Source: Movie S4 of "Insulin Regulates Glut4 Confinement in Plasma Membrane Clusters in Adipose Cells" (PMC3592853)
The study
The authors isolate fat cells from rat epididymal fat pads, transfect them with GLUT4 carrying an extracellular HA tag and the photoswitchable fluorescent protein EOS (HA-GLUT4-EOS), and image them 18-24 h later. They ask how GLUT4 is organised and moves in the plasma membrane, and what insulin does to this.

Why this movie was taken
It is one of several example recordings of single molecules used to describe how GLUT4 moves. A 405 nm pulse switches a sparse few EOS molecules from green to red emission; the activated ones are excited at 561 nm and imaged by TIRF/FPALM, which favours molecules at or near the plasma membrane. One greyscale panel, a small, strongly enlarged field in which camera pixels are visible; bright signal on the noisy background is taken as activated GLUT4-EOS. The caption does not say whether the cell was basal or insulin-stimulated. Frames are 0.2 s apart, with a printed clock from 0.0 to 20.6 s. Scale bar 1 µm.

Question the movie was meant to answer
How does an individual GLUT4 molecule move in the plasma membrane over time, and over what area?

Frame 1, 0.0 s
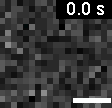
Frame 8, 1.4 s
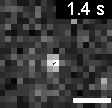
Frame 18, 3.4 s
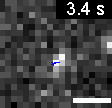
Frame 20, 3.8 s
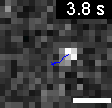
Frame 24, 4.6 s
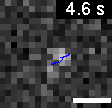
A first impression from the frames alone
GLUT4 switches from near-immobile to mobile in a single track. Seen: for about 1.6 s (1.4-3.0 s) the drawn path only scribbles within about 0.13 µm on a bright spot. From 3.0 s the whole spot shifts, reaching about 0.5 µm away by 3.8 s and turning back by 4.6 s. Brightness was good while it was still, so the stillness is not poor tracking. Inference: GLUT4 may be released from a binding site (cluster, clathrin structure, docked vesicle) into a larger confined zone. A vesicle fusing and releasing GLUT4 into a restricted membrane patch would give the same sequence, but nothing here shows fusion. This is one transition, so a slow stretch could be chance.

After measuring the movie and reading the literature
GLUT4 held still, then roams a small patch
In one movie, one fat-cell glucose transporter stays nearly still for about two seconds after it lights up and then roams a patch about half a micrometre wide; what held it is untested, and the authors already describe release from clusters.

One transition, in one molecule, in one movie, is all this rests on. The exact sequence was not found again in the three other movies opened, and the cause cannot be tested here because Movie S4 has no cluster or fusion channel.

What is seen: a GLUT4 molecule lights up at about 1.2 s and scatters by only 19 and 28 nm until 3.0 s, against an expected error of about 14-20 nm. A strictly fixed point fits only if that error is underestimated (chi2/dof 2.4), so it is near-still rather than proven immobile. It then moves half a micrometre within a second and roams until 19.6 s in a zone about 0.5 µm long. Brightness and fit error do not change, so the stillness is not poor tracking.

Chance was tested. A single confined state gave so still a 10-frame window anywhere in 0.04-0.13% of simulated tracks, in about 0.5% when window length was free, and in 0.06-0.6% with hard walls; a hidden-Markov bootstrap gave 1 of 300. The first reader's refutation test was thus run and did not refute, although the event was picked after viewing.

The other movies give mixed support. The free walker of S3 never pauses like this (0 of 177 windows). In S5 a spot trapped at a GLUT4 cluster is as still as the hold (0.031 µm). In S6 a molecule sits at a cluster for about 30 s and leaves, but while there it is looser (0.082 µm, part of it localisation error). So a tight hold matches cluster residence in one of two cases. The molecule also returns near its hold site three times without recapture.

The best reading, about 50%, is release from a binding site or cluster into a restricted patch; the site's identity is inferred. A tethered vesicle and motion within a large cluster remain open. Fusion has no support but is untested.

The source paper, the nearest work opened, already reports and plots trapping and release (Fig 4, Movies S5-S6). What remains new is small: a switch inside a track labelled simply as confined, from near-still to a zone wider than the paper's 60-240 nm clusters, with motion three to four times slower than my S3 walker. The paper says clustered GLUT4 does not immobilise; one near-still spell of two seconds only hints otherwise. Scale bars in Fig 2 and the movies disagree, so absolute sizes carry that caution.

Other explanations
- Chance still stretch in one confined state: about 12%. P 0.0004-0.006 over the nulls tried, but it is one event picked after viewing, and a patchy membrane is not among the nulls.
- Vesicle tethered, then loosened under the membrane: about 15%. For: slow D and a small zone. Against: TIRF activation favours the membrane; steady brightness. Not excluded and not testable here.
- Movement between sub-sites inside one large or compound GLUT4 cluster, as the caption 'within GLUT4 cluster' would have it: about 13%. For: the authors' own label. Against: the zone is about 0.5 µm long, while their clusters are 60-240 nm.
- Vesicle fusion then release: about 5%. No brightness change or spread at 3 s, but there is no fusion reporter, so this is untested rather than refuted.
- Artefact (drift, defocus, overlay, exchange of two molecules): about 5%. The spot goes out and back without a gap or amplitude step, no frames repeat, and the overlay left no camera pixel unusable. Drift could not be measured directly.

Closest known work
- PMC3592853 (source, opened), the nearest. Same probe and cells; reports trapping at and release from clusters, the latter into free diffusion. Left as new: one within-track switch from a tight hold to a still-confined wider zone, in a movie presented as a single confined class.
- PMC10600063 (2023 review, opened, selected passages): stationary clusters and diffusible monomers, cites this source. The passages read show no within-track immobile-to-confined switch.
- PMC6226389, PMC4608688, PMC2768823 (search abstracts only, a check, not opened): hidden-Markov detection of two-state or confinement switching in single tracks, including LFA-1. Same kind of event, other molecules.
- PMC2912357 (quantum-dot GLUT4): tried, not in the open collection.

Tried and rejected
- Dim signal or poor tracking as the cause of stillness: rejected; amplitude and fit error are equal, and noise adds apparent motion.
- Repeated or spliced frames: none.
- Drift at 3 s: unlikely, since the spot goes out 0.5 µm and returns; no fiducial, so not excluded.
- A second hold later in the track: none; the next lowest non-overlapping 10-frame Rg is 0.065 µm.
- Recapture at the same site: close passes at frames 49, 74 and 89, no hold.
- Strict immobility: not supported at nominal error (chi2/dof 2.4), so I say near-still.
- Method check on trapped or stationary spots: S5 trapped spot 0.031 µm, another stationary S5 spot 0.022 µm, so the fit can find stillness. That these spots are single molecules was not verified.
- A sevenfold slowing relative to free GLUT4: not kept. In my own pipeline the free walker of S3 has MSD 0.032 µm² at 0.2 s, D about 0.04, below the paper's 0.092; the S4 mobile phase is then about three to four times slower.

